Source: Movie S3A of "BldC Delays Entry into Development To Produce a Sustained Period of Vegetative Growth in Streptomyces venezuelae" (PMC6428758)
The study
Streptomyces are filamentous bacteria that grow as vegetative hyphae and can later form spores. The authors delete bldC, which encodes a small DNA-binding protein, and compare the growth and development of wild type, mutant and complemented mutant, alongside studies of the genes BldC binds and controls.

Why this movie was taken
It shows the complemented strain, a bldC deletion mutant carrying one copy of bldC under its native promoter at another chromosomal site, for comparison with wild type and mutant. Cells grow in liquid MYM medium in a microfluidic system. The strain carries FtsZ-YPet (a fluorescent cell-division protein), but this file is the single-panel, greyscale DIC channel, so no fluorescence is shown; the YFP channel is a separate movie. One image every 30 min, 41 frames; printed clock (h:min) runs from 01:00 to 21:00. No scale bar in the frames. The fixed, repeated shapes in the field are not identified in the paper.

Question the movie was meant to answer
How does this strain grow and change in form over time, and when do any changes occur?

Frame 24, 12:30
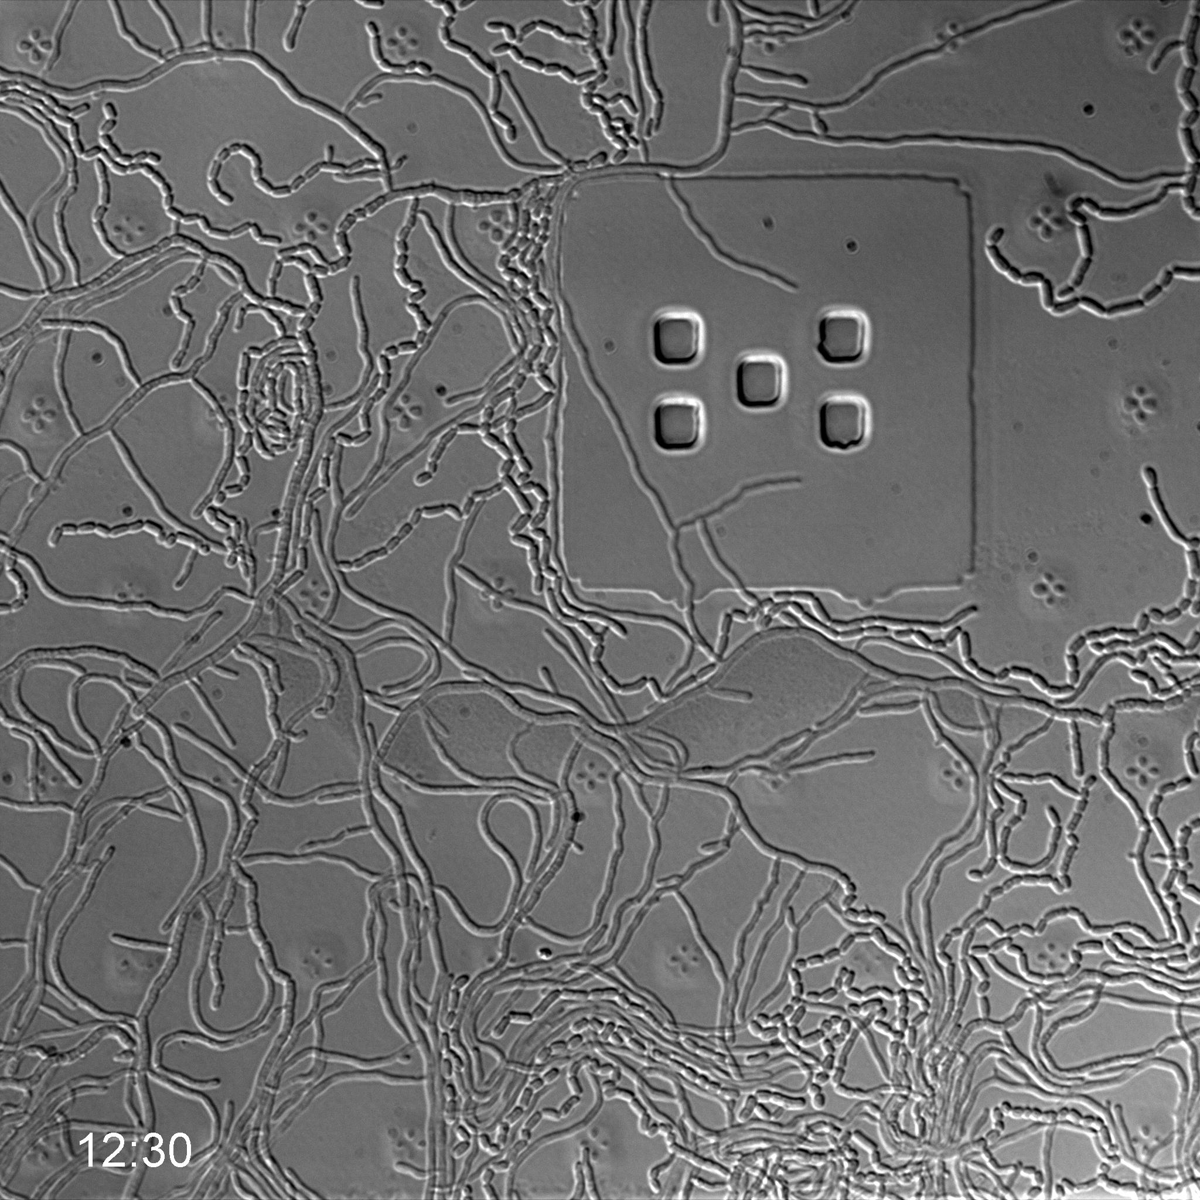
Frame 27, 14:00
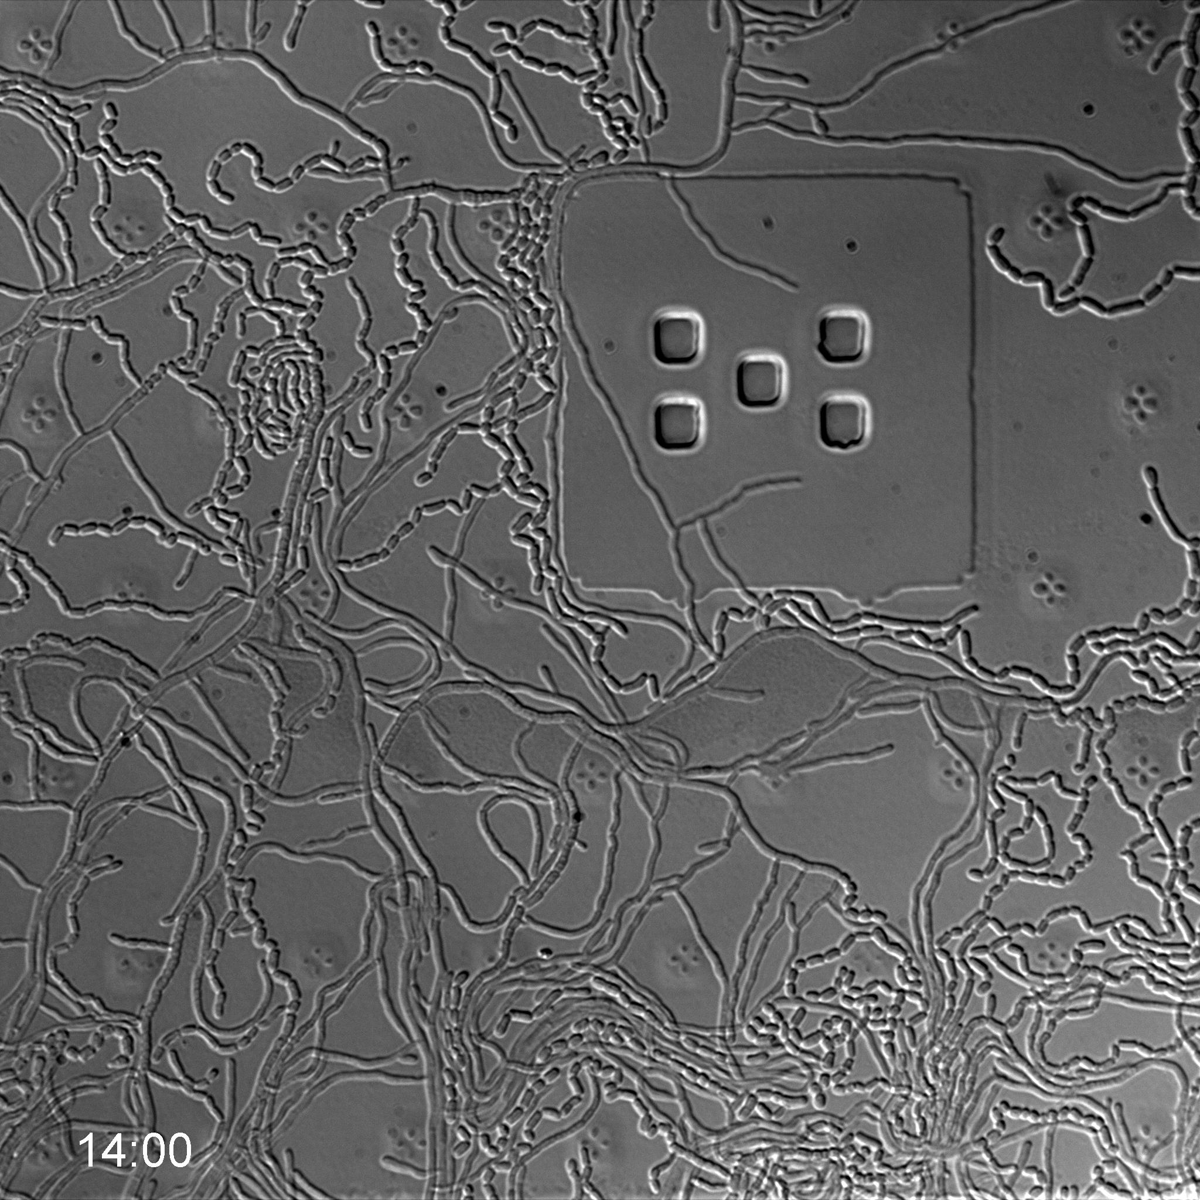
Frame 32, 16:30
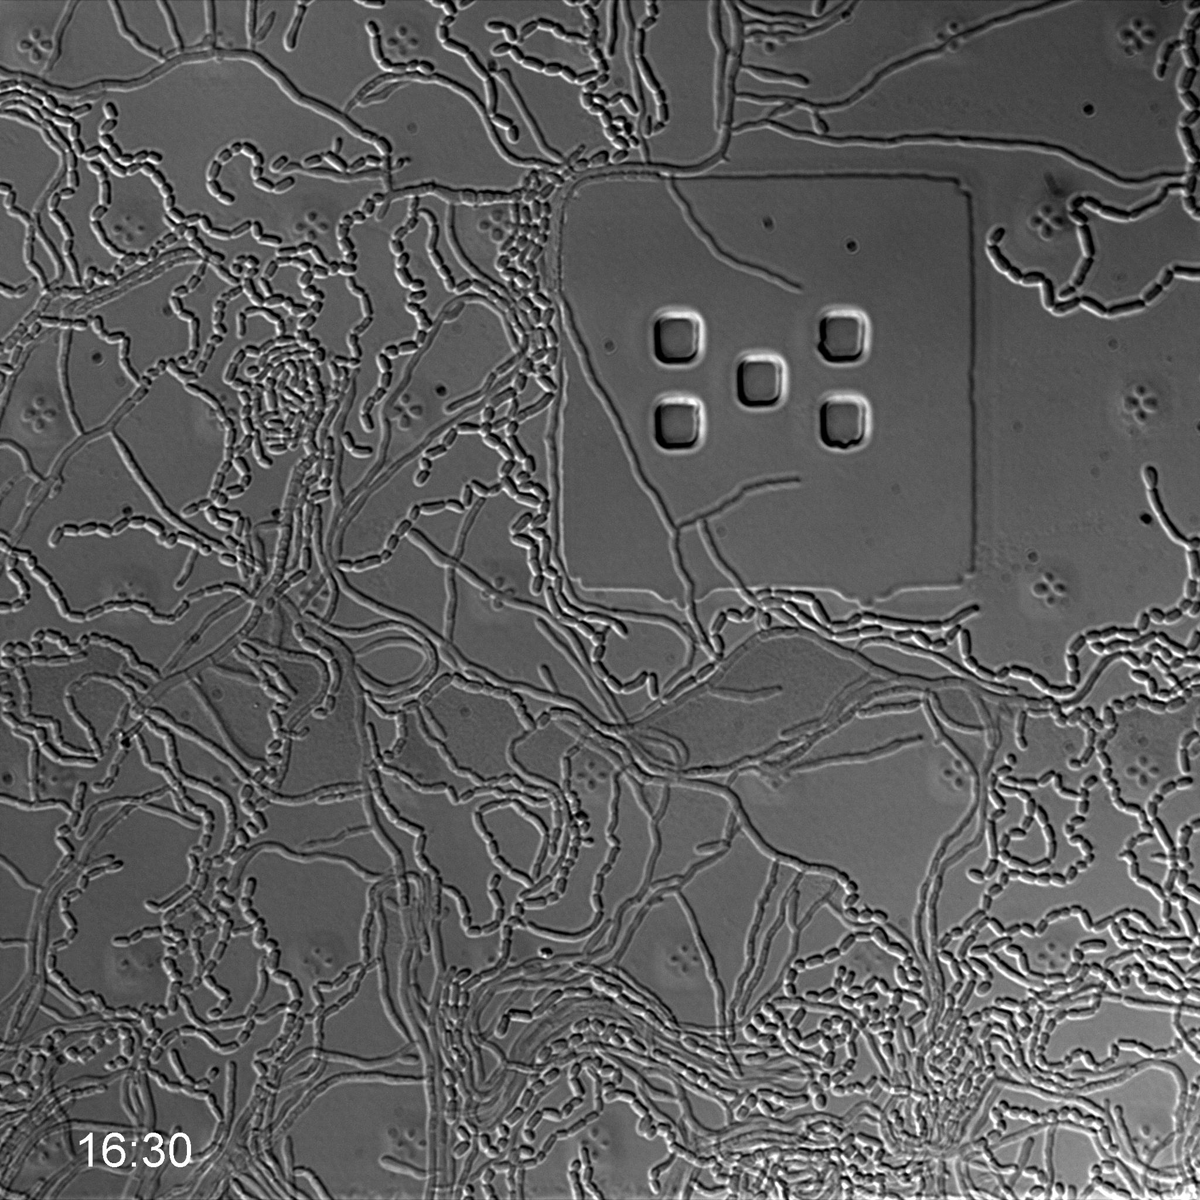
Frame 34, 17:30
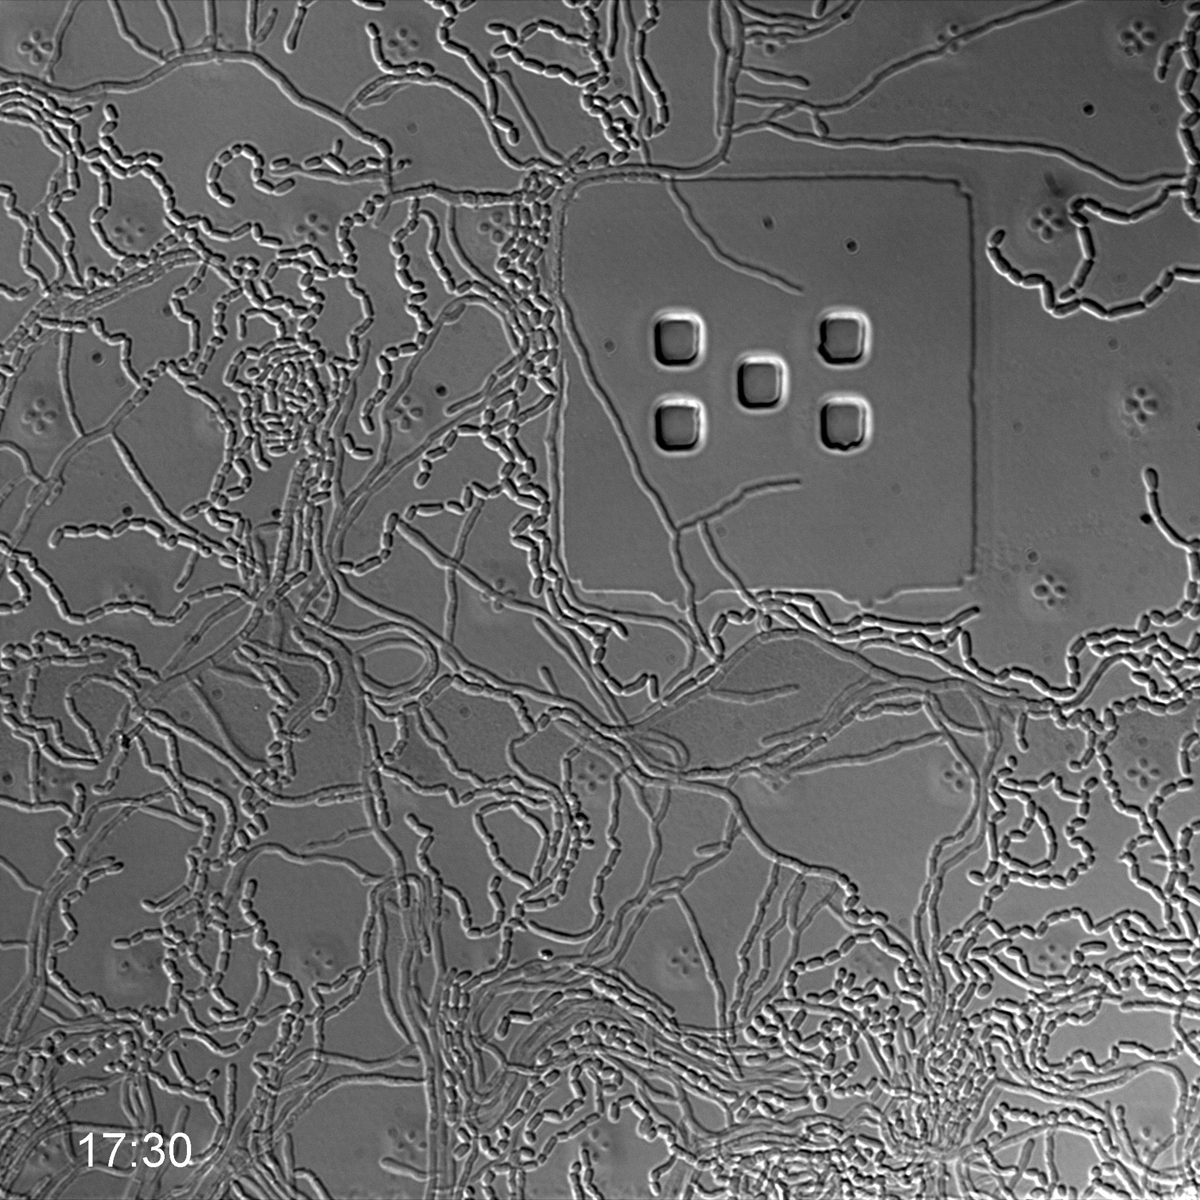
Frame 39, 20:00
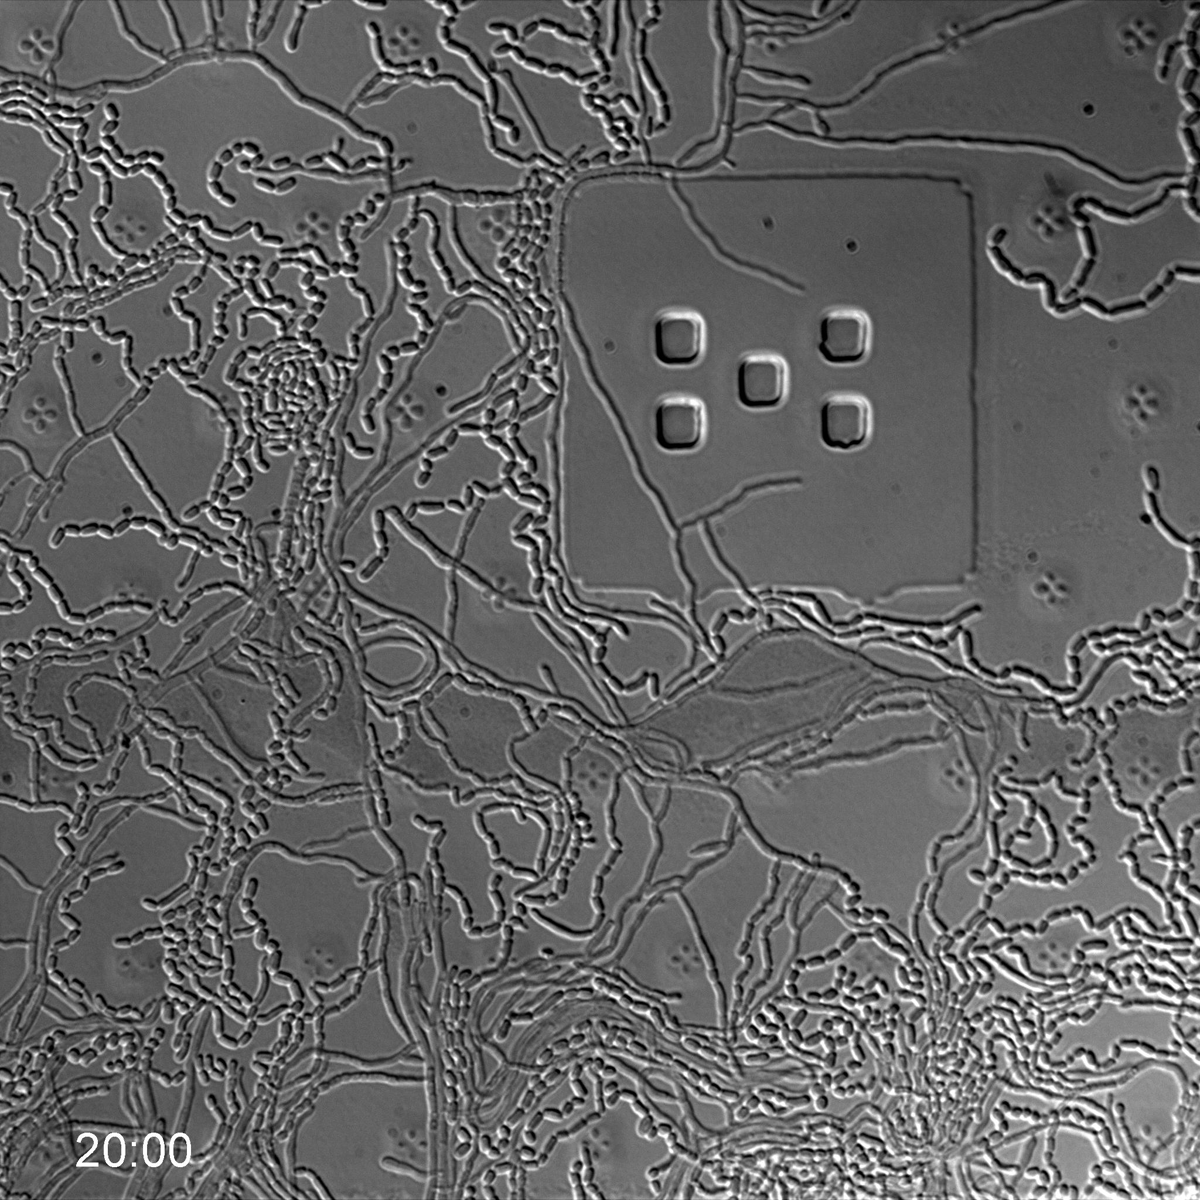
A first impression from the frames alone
One filament holds a long-lived border between a segmented and an undivided part, and a new branch later arises near it. Seen: from about 11:30-13:00 the part of the long arm nearest the tangle becomes beaded, while the continuous part beyond stays smooth for about eight hours. At 20:00 a side branch emerges from the smooth part close to the border and is several times longer by 21:00. The trunk below the square shows a similar smooth-to-beaded change along its length. Inference: an existing vegetative cross-wall may insulate the compartments, so that fate is set compartment by compartment, and the undivided side keeps the ability to make a new growth pole.

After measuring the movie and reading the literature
Spore-forming stretches stop near older division rings
In three of three filaments measured, the main stretch that turned into spores ended within 13 pixels (about one spore length) of a place where a single division ring had formed earlier, and the 'new branch' seen beside one of them is really a neighbouring filament that grew across it.

What could not be tested comes first. No membrane or wall stain exists here, so whether a closed, insulating wall lies at the border is inferred. The match between ladder ends and earlier rings is only modestly beyond chance (5 of 6 within 13 px, P = 0.04 with all rings), and the limit was set after seeing the data.

Streptomyces hyphae make rare cross-walls while growing and later make ladders of septa that become spores. The reader saw one arm with a lasting border between a beaded and a smooth part, and a branch arising near it.

The border is real. The arm is one filament from 06:00, and the part toward the tangle beads from 11:30. In the companion FtsZ-YPet movie a lone ring appears at the future border at 05:30-06:00. The ladder forms only on the tangle side from about 08:00, and at 09:30 the mean signal is 119 inside and 27 just outside. The trunk below the square and one wild-type hypha also end their main ladder within 13 px of an earlier ring, giving 3 of 3. A second wild-type hypha was laddered throughout and offers no border.

The smooth part is not uniform. Between older rings at 171/176 and 219 a late ladder forms from about 12:00, and a piece between the two ladders never makes one.

Some results go against a simple rule. At least eight weaker early rings lie inside ladders on the two complemented-strain filaments, several rings bound no ladder, and one ladder end misses by 17 px. So an early ring does not by itself stop a ladder.

The branch is not one. A neighbouring hypha starts below the arm at 11:30, pauses, resumes, reaches the arm at 18:30-19:30 and emerges in line on the far side at 20:00. The reader's own refutation condition is met, and nothing here shows that the undivided side can make a new growth pole.

The likeliest reading, about 70%, is that earlier cross-walls bound the pieces that sporulate. The paper says lone rings mark cross-walls and ladders mark sporogenic hyphae; Fig. 3C crops another region. In the same species, later work found ladders within the tip compartment, and throughout the mycelium when cross-walls are missing. The idea is therefore known. What is added is a small set of non-tip borders near earlier rings, and one arm whose pieces start about four hours apart.

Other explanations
1. Gradient of age, nutrients, flow or distance from the tip sets the border and the ring match is chance: about 20%. For: P = 0.04 only, and several early rings crossed. Against: step of about fourfold over ~10-20 px; unladdered piece between two laddered ones.
2. The border ring is simply the first ring of the ladder: about 8%. Against: on the arm it is alone 4-5 frames earlier; on the wild-type hypha it appears at frame 19 with the ladder at 22-23, a shorter lead.
3. Two overlapping filaments: about 2%; the arm is single at frame 11.
4. True new branch from the undivided side: about 2-3%; it would have to emerge where and when the incoming tip arrived.
5. Drift, focus or display: <2%; drift corrected, DIC and YFP agree.

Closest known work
PMC8748795 (passages opened; SepX, same species, FtsZ-YPet): wild-type ladders form near synchronously within the tip compartment of a hypha; without sepX there are no cross-walls and ladders spread through the mycelium; authors propose that compartments promote ordered progression. Same: ladders limited by compartments. Left as new: on non-tip trunk, border near a ring seen earlier, and neighbouring pieces laddering about 4 h apart with an unladdered piece between (one arm). 
PMC6428758 (source, passages opened): lone rings are cross-walls, ladders are sporogenic. 
PMC4852455 (passages opened): sporogenic compartments in S. coelicolor; no such link in passages read. 
PMC4990651, PMC4909990 (abstracts only): vegetative compartments and cross-membranes.

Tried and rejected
New branch from the undivided side: rejected by tip tracking. Overlapping filaments: rejected. Smooth part as one undivided domain: rejected. Every early ring stops a ladder: rejected, at least eight weaker early rings lie inside ladders. First wild-type kymograph misplaced by a 20 px header offset, discarded, redone. Automatic below-arm tip finder failed after frame 28.

